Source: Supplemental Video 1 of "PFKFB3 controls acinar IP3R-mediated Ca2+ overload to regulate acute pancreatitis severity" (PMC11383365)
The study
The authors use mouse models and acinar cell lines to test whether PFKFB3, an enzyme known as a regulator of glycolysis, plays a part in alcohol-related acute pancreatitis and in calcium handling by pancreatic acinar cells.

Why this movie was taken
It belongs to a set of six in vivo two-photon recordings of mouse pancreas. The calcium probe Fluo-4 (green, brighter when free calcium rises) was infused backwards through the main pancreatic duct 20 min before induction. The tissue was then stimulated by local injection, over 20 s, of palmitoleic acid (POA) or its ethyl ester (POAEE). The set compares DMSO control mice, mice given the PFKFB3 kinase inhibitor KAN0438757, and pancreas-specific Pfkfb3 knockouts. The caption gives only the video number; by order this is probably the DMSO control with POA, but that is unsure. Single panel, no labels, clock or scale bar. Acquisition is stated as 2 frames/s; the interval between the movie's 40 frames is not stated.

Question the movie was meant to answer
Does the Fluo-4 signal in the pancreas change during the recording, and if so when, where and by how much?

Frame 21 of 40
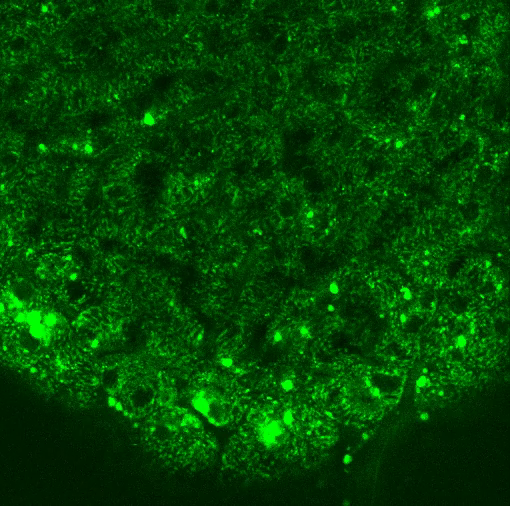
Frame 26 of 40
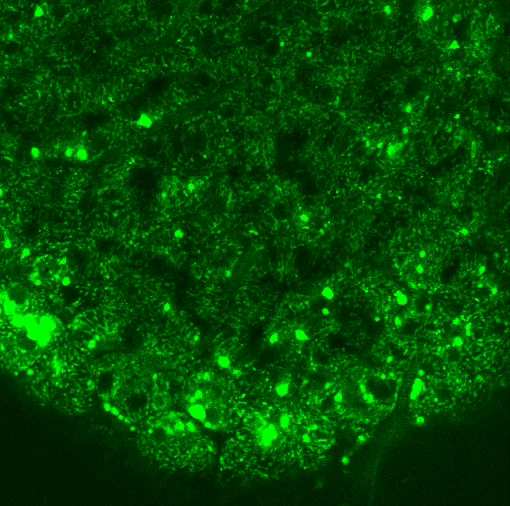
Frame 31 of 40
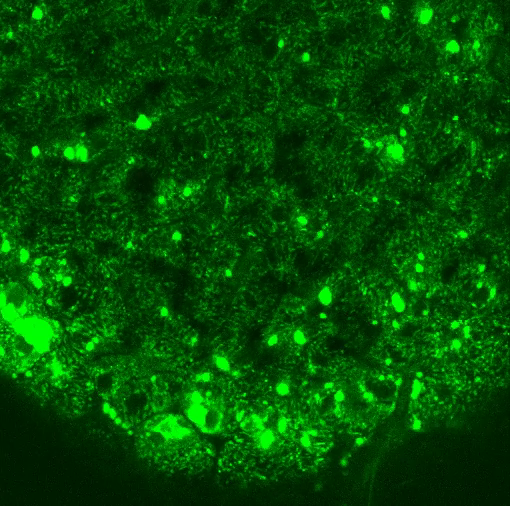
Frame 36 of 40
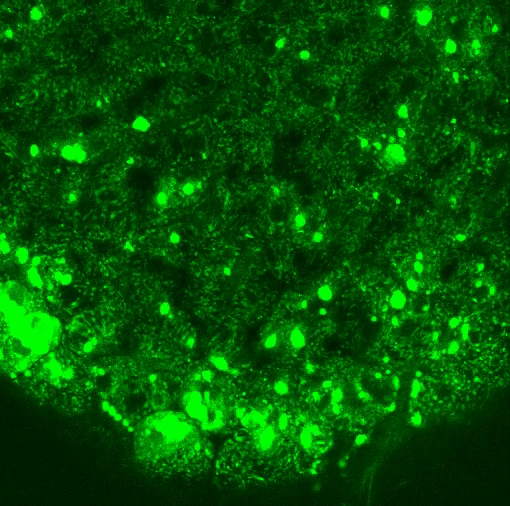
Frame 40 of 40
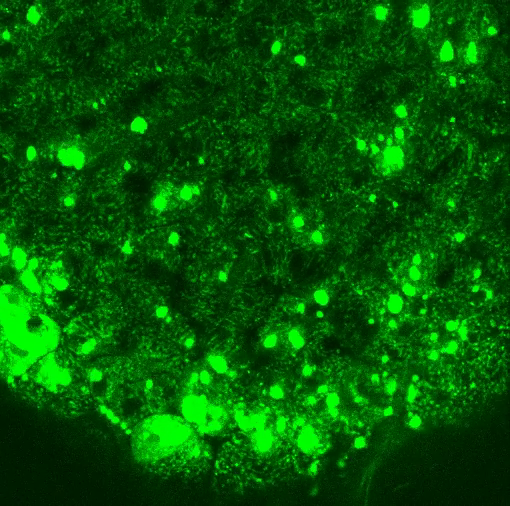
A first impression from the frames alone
Overload fills one part of an acinus and stops at a nearly straight internal border. Seen: the central patch expands and a smooth haze reaches the outer border on one side, while the adjoining part stays granular and dimmer across a nearly straight edge through frame 40. Established: acinar cells are normally coupled by gap junctions, and high calcium can close these in other cells. Inference: the edge is probably a cell boundary, so one cell has lost calcium control and its neighbour is isolated or still clearing calcium. This may be single-cell containment of injury within one secretory unit.

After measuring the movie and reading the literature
Calcium overload stops at a fixed internal border
In a living mouse pancreas given a toxic fatty acid (treatment inferred by matching the movie to the paper's figure), the calcium-dye signal filled one part of a lobule-edge unit and stayed behind a fixed, nearly straight line for about 20 seconds, most simply because the line is a border between cells or between neighbouring acini.

Whether this is containment by uncoupling cannot be tested here: there is no membrane label, z-stack or coupling measurement. What can be tested is the edge, and in this one structure it is real.

Between frames 22 and 40 the bright part rises from 80 to 173 grey levels, the granular part from 71 to 92, and a separate acinus across the cleft from 77 to 94. In frames 31-40 the steepest fall of added signal stays within one or two pixels in the middle and right segments while the inside rises about fourfold. The compartment fills in place; this is not a travelling front that is later stopped. The clean straight run is short, about 22 columns, and the left segment lies off the fitted line. The granular side also rises slightly, so isolation is not absolute. The bright part is not truly smoother; diffuse signal submerges its grains.

A sharp fixed limit to a diffuse signal most simply means membrane, but which one is unsettled. The granular part came into plane only at the shift of frames 20-21, so it may be a second acinus. Separate acini are isolated in any case (PMC9809903) and need no protective closure. The shared outer contour argues for one acinus. The bright part measures about 34 by 23 micrometres by the paper's bar, large for one cell, so 'single-cell' is not shown.

Fixed edges were found in three of three masses measured, picked by eye, one each in Videos 1, 2 and 5. In Video 5 my first two attempts did not show it; the line was then placed on the visible border, and tissue beyond it brightens late (10 to 43). None of the three is shown to be an edge inside one acinus. Video 4 brightens mainly as blobs, and Videos 3 and 6 do not respond.

The source paper prints the first and last frames and averages seven regions. Its text searched does not discuss neighbours or connexins, and Figures S11 and S15 do not show borders. Figure 5E matches this movie to WT-DMSO with POA and implies about 2 s per frame.

The nearest work is old: acinar cells couple within an acinus and can be uncoupled by strong stimulation, and slice imaging shows synchrony within but not between acini. What remains is an in vivo example of confined filling with an open cause. A z-stack with membrane label would decide between one acinus and two; dye transfer would then test uncoupling.

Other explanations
1. Two abutting or overlapping acini (about 45%). For: the granular part came into plane only at the frame 20-21 shift; it then behaves like the separate acinus; different acini are electrically isolated, so no closure is needed (PMC9809903). Against: almost continuous shared outer contour, no visible cleft.
2. Cell border within one acinus, neighbour uncoupled or still clearing calcium (about 40% for the border; the containment mechanism much less, see novel case). For: shared contour; calcium-linked uncoupling known in acini. Against: no coupling measurement, no membrane label, no second nucleus.
3. Sub-cellular barrier in one large cell, such as a dense basal ER zone (about 10%). For: one nucleus visible. Against: a diffuse cytosolic signal should not keep a sharp edge for about 20 s.
4. Glare, display saturation, focus or registration artefact (about 5%). Against: bright-side ROI unsaturated, edge fixed while the core grows, dark cleft beside the core stays dark, no focus jump in 31-40. Blur may still explain part of the small outside rise.
5. Uneven dye loading. Against: both parts similar at frame 22 (80, 71). Not excluded, as brightness mixes dye and calcium.

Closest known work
Nearest, opened: PMC9809903 recounts Iwatsuki and Petersen: cells in an acinus are coupled, different acini isolated, and coupled cells can be fully and reversibly uncoupled by supramaximal ACh. Same: a barrier between or within acini is expected. Left as new: only an in vivo picture of a fixed border during POA overload; the mechanism is not shown here.
PMC9165796 (opened): slice calcium imaging, synchrony within but not between acini; cites partial uncoupling at high agonist. Differs: physiological agonists, no overload.
PMC6046068 (opened): signals do not pass between acinar and stellate cells. Differs: cell types.
PMC8289871 (opened): POA-induced ATP depletion and pancreatitis; passages read do not address borders.
PMC7014422, PMC5258758 (abstracts only): cells uncouple as one dies; fatty acids regulate connexin channels. PMC4156068 (abstract only): POA injury.

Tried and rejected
Sigmoid fit suggesting an advancing edge: driven by the growing core (replaced by). Early dip as proof of membrane: parallel lines dip as much. 'Smooth' texture as a separate property: scatter does not fall. Area threshold for the bright part: merged with neighbours. Column-wise trace in Video 5: scattered because the box included the core, median 343 to 326.5 px; first line in Video 5 lay about 10 px outside the mass and found no fixed edge until frame 37; replaced by a line placed on the visible border, so that placement was post hoc. Video 2 trace: median 429 to 431.5. Saturation/glare as the cause of the edge. Title/abstract searches found no direct match for such containment.

